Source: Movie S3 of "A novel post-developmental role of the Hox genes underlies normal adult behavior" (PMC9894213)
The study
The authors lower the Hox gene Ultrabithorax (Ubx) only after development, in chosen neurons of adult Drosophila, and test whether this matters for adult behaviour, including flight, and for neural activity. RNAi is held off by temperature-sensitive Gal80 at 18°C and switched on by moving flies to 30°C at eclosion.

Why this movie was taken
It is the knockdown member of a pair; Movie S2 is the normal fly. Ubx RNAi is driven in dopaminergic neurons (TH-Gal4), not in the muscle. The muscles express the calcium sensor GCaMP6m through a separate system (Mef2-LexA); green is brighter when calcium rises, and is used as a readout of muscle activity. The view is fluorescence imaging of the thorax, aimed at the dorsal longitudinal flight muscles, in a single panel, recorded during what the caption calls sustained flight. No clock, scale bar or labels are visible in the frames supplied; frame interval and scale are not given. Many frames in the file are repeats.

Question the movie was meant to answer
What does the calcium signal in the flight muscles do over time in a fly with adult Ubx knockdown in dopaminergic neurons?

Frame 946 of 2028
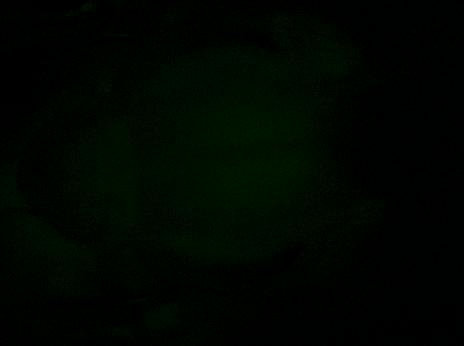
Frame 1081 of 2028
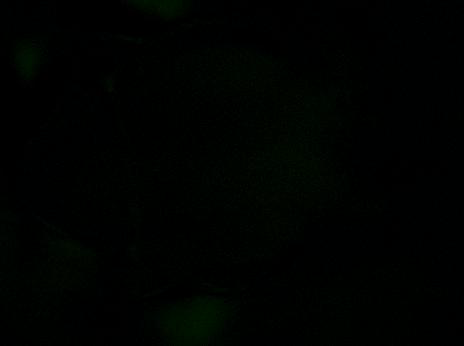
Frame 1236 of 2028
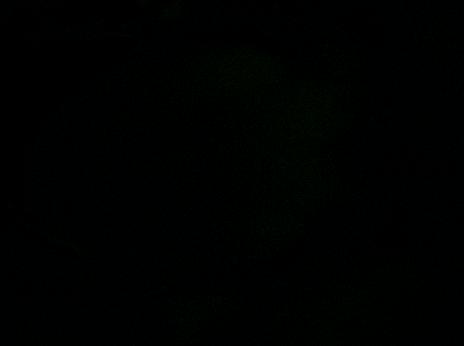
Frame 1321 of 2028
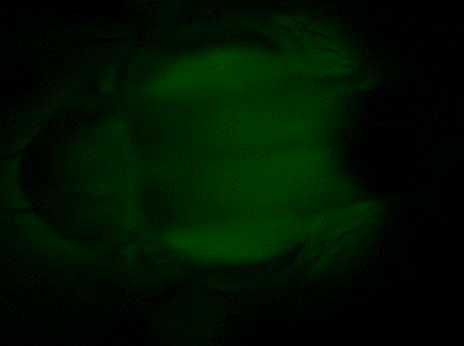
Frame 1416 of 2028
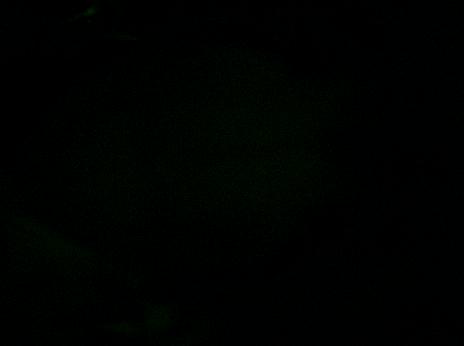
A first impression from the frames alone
Compact calcium signals travel along single flight-muscle fibres in both directions. Seen: a compact glow keeps to one fibre's lane and moves forward at 889-901 and 1169-1197. Front-end patches at 1606 and 1996, on opposite sides of the midline, extend rearward as they fade. Ordinary responses light the lane along its length. Known: nerve endings are spread along the fibre, so a spike should raise calcium along it nearly together; propagating release occurs in other striated muscle with overloaded stores. Inference: local self-propagating release in an undriven fibre, unexpected in asynchronous muscle with sparse sarcoplasmic reticulum. Passing legs or other moving tissue could imitate it, though it would be less likely to respect lane width.

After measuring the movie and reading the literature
Calcium signal crawls along fly flight-muscle lanes
In one tethered fly, a compact patch of calcium-sensor glow travelled slowly along a single flight-muscle lane in four clear events and one weak one, forward in three and rearward in two, whereas ordinary responses lit the lane almost all at once.

The tests that would settle mechanism (a reference dye, silenced motor neurons, blocked calcium stores, a resting control fly) cannot be run on these files. What can be tested is whether the signal travels, and it does.

Fly dorsal longitudinal flight muscles are stretch-activated: a motor spike only has to raise calcium, and should do so along the fibre almost at once. Isolated ordinary responses here do that: six lane traces from four events show less than half a file frame of delay over 260 pixels.

Five events in this one fly behave differently, four clearly. At 1169-1197 a small glow appears alone at the rear of one lane and moves forward in eight even steps, 7.5 pixels per frame. At 889-901 a patch starts mid-lane soon after an ordinary response and runs to the front attachment. A third forward case, not in the original note, grows out of an ordinary response at 1241. At 1993 a patch ignites at the front and spreads rearward as it dims. The fifth, at 1605, is weak: it also jumps sideways, and two neighbouring fibres lighting in turn could explain it. Forward waves keep the width of the lane that ordinary one-sided responses reveal; rearward ones spill over. So the reader's observation stands, but front starts are only two of five.

The best explanation is a slow calcium wave in the fibre or stacked fibres of one side. In the same muscle a spike's calcium rises in 6 ms and decays in about 80 ms, so one conducted spike cannot sweep along over many frames, and the reversed direction argues against ordered nerve branches. Flashing tissue exists in this movie but outside the lanes. The dorsal vessel, gut or scutellar pump would not be expected to fill a lateral lane to its front end. Regenerative store release is inference. All five events come after frame 880, so damage, heating or load may start them.

A link to Ubx is untested. The control muscle in S2 is bright almost throughout and could not show such waves; S9 images motor neurons.

In the passages and figures read, the paper describes only lower overall activity and plots region averages. Calcium waves are known in heart and smooth muscle, and local release in bee leg muscle. I found no report of travelling waves in adult asynchronous flight muscle, though one primary imaging paper was not available. It is a small single-fly observation that needs repeating in resting controls.

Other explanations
1. Moving tissue or leg (about 8%). For: out-of-focus patches do flash at the rear and lower edges. Against: those lie outside the lanes; waves take the lane's width and end at its front outline.
2. Another Mef2 muscle below the cuticle: dorsal vessel, gut or scutellar pump (about 7%). For: slow peristaltic waves; the 1169 event begins under the scutellum. Against: patches lie to either side of the midline and fill a flight-muscle lane to its front end.
3. Motor drive recruiting branches or neighbouring fibres in turn (about 7%). For: 1605 shifts sideways, and one neuron serves the two dorsal fibres. Against: nerve and spike conduction take milliseconds, and direction reverses.
4. Local contraction changing focus (about 3%). Against: by eye, patches rise from near background without displacing neighbouring lanes (not measured). Not excluded for the weak 1605 tail.
5. Local injury, tether or heat damage starting true calcium waves (about 30%, overlaps the best explanation as its cause). Front starts near the attachment fit it; untested.
6. Ubx knockdown makes the fibre prone to waves (under 10%): untested.

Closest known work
Nearest: PMC10232364 (opened at passages; Nature 2023), in vivo GCaMP8f in Drosophila DLM fibres. Same: muscle, dorsal view, calcium readout. Differs: each motor spike gives one fast response (rise about 6 ms, decay about 82 ms) measured in one region; no travelling signal in the passages found. Left as new: slow travel along the lane, in both directions.
PMC8373864 (opened at passages): local calcium release events in isolated honey bee leg muscle. Same: local release in insect muscle. Differs: micrometre-scale sparks in non-flight fibres, not long waves in vivo.
PMC5263198 (opened at passages): review of Cameleon imaging of flight muscles in flight. Differs: mean levels and left-right balance.
PMC5399620 (opened at passages): spontaneous calcium twitches and injury-evoked calcium in pupal abdominal muscle. Differs: developing, other muscle.
PMC13171102 (opened at passages): Drosophila ryanodine receptor in larval and embryonic muscle; no adult flight-muscle imaging in the passages found.
PMC3567057, PMC13754233 (search only): regenerative calcium waves in smooth and heart muscle, the known kind.
Lehmann et al. 2013, the primary Cameleon paper, did not appear in the search and was not read.

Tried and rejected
- Repeat, splice or compression artefact: fine noise is nearly independent between kept frames (median correlation 0.10) and wave steps are steady.
- 'Ordinary events slant as much': isolated ones do not (0-0.43 frames per 260 px); compound bursts slant somewhat, attributed to plateaus and uneven dimming, and were not counted.
- The automatic uneven-lane test also flagged 381, 949, 1081, 1253 (lower), 1317, 1417-1421, 1793 and 1841-1845; I read these as burst onsets or tails, residual dimming, or a rear-biased response, and did not count them. That choice was made by me, not blind.
- A lateral-edge flash at 449-457 does not travel.
- Matching S3 to a Fig. 1I trace for a clock failed.
- S2 residual kymograph shows no diagonal band, but no positive control was recovered in that bright muscle, so the null does not count.

